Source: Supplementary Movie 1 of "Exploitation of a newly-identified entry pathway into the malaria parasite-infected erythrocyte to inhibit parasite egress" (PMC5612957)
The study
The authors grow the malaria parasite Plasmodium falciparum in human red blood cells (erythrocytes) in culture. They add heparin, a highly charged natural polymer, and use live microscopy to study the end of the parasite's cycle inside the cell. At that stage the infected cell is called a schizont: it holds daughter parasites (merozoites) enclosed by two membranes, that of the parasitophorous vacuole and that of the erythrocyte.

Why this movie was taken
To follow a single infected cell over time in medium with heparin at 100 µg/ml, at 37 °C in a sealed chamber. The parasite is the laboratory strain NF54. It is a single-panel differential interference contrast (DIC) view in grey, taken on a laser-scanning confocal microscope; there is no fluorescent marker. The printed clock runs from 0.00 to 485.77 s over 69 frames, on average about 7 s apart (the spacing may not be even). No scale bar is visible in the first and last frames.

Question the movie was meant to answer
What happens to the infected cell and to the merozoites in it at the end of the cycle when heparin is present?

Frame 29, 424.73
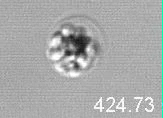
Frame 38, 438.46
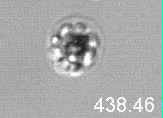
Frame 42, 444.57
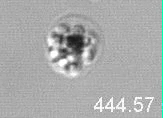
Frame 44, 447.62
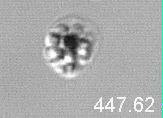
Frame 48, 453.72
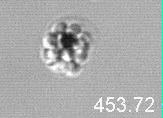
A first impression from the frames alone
Merozoites do not spread into the emptied crescent space. Seen: after host cytosol clears, the faint arc still stands off from the merozoites on this side. They shift and regroup for about a minute, yet the gap is never filled and the mass stays to one side. Inference: a broken vacuole and loose merozoites should let them enter the whole host compartment. Something besides the outer membrane may hold them: tethers to the residual body, adhesion to each other (possibly through heparin), or a vacuole membrane still partly intact. The last would mean the host membrane became leaky while the vacuole remained a container, contrary to my main reading.

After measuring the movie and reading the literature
Heparin-trapped merozoites partly enter the emptied gap
In the one red cell filmed, malaria daughter parasites stayed bunched after the cell's contents leaked away and left a thin empty rim on one side, but that rim was only about one parasite wide and parasites moved partway into it, as the paper's own account of trapped, sticky clusters would lead one to expect.

What cannot be tested comes first: this movie has one cell, one focal plane, no membrane marker and no untreated control. It can show where merozoites go, not what holds them.

A schizont in heparin keeps a crescent of host cytoplasm on its upper right until about 419 s. Within one or two frames the crescent loses contrast, merozoites become individually visible, and a faint arc remains where the cell edge had been. The first reader noted that merozoites never fill the space beneath it.

In this one cell the gap is real. It is present in 41 of 41 frames, and the arc does not follow the parasite outline as a halo would (r = 0.11). But merozoites do move partway in. The parasite edge shifts about 2 px outward at clearing. Over the last minute the gap over the top falls from 11.1 to 7.6 px. Testing this harder narrowed the claim: the fall belongs to the right side (13.1 to 7.1 px), while the left stays at 9.0 to 9.2 px, and it is not steady. Contact at single points cannot be excluded, because the method has a 3 px floor. At about 0.11 micrometre per pixel, the space was about as thick as one merozoite, so it poorly tests whether they could roam.

Why do they stay together? The paper largely answers. At this dose 85% of 60 clusters have a fragmented vacuole membrane and lose a vacuolar dye; one panel shows a broken vacuole with a rim standing off the cluster. Clusters also persist at egress sites, where nothing encloses them, in 56.5% against 17.7% of controls. The authors suggest heparin glues merozoites. That, or attachment round the residual body, is my preferred account at 70%; the two cannot be separated here.

A partly intact vacuole stays possible at 15%. The unmoved left side fits it; the lobed outline and rightward entry speak against it. Merozoites outside the focal plane take 10%, a halo 5%.

Evidence from elsewhere is thin. The one testable other movie, at lower dose and in a doubly pigmented cell, shows no lasting gap and disperses at 41 s. Protease-arrested merozoites with broken vacuoles do strike the host membrane, which makes the bunching here worth a direct comparison.

The paper describes this very cell as semi-dissociated merozoites retained in the erythrocyte and prints the arc, without remarking on the gap. What remains is a small single-cell detail.

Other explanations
1. Vacuole membrane still partly intact as a container: 0.15. For: compact mass; outline over the top moves only about 2 px at clearing and the left part stays put; 15% of the paper's clusters lacked a clearly broken vacuole. Against: lobed outline with merozoites protruding unequally, rightward entry into the gap, no second contour seen (a bare vacuole membrane could be invisible in DIC), 85% broken.
2. Merozoites above or below the plane fill the space: 0.1 as main account. For: one focal plane, merozoites change focus. Against: the in-plane gap persists in 41 of 41 frames. Not testable here.
3. Arc is a DIC halo: 0.05. Against: continuous with the former cell edge, about 1 micrometre off the mass, does not follow the parasite edge (r = 0.11), and phalloidin rings surround clusters in Figure 3D. For: no membrane dye in this movie, and the arc fades late.
4. Residual dense host cytosol or skeleton in the space keeps merozoites out: not measured, included within the above as a possible contributor.

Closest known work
PMC5612957 (source, opened): nearest; the same cell. Same: trapped clusters, broken vacuoles, poor dispersion, adhesive explanation. Left as new: only a description of the residual one-sided gap and partial entry in one cell.
PMC3117855 (passages opened): E64d/EGTA-AM-arrested schizonts break the vacuole but stay trapped, and merozoites impinge on the host membrane. Same: vacuole breakdown in an unruptured cell. Differs: no heparin; merozoites reach the membrane.
PMC3564835 (passages opened): normal 'flower' stage with swollen vacuole, shrunken host cytoplasm and poration; no trapped gap.
PMC3649973 (passages opened): vacuole rupture and limited host permeabilisation precede host rupture; E64 traps merozoites.
PMC13183284 (passages opened): live vacuole rupture before host breakdown, merozoites moving round the residual body.
Nothing else on this gap in 8 searches.

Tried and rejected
First radial tracker: wrong centre, discarded. Sector tracker and path tracing: jumped between parasite edges and arc; gap averages (10.7 to 4.1 and 9.4 to 4.8 px) not used, though they also fall. Circle fit: fell only 11.4 to 10.2 px and missed the lower-left rim; not used for measurement. Column method retained, then stress-tested over thresholds, smoothing and left/right halves: the fall survives overall but belongs to the right side, and my first statement that the whole gap narrows was too wide. My first statement that the outline is unchanged at clearing is also corrected to about 2 px outward. Second contour for the vacuole: none seen, not proof of absence.

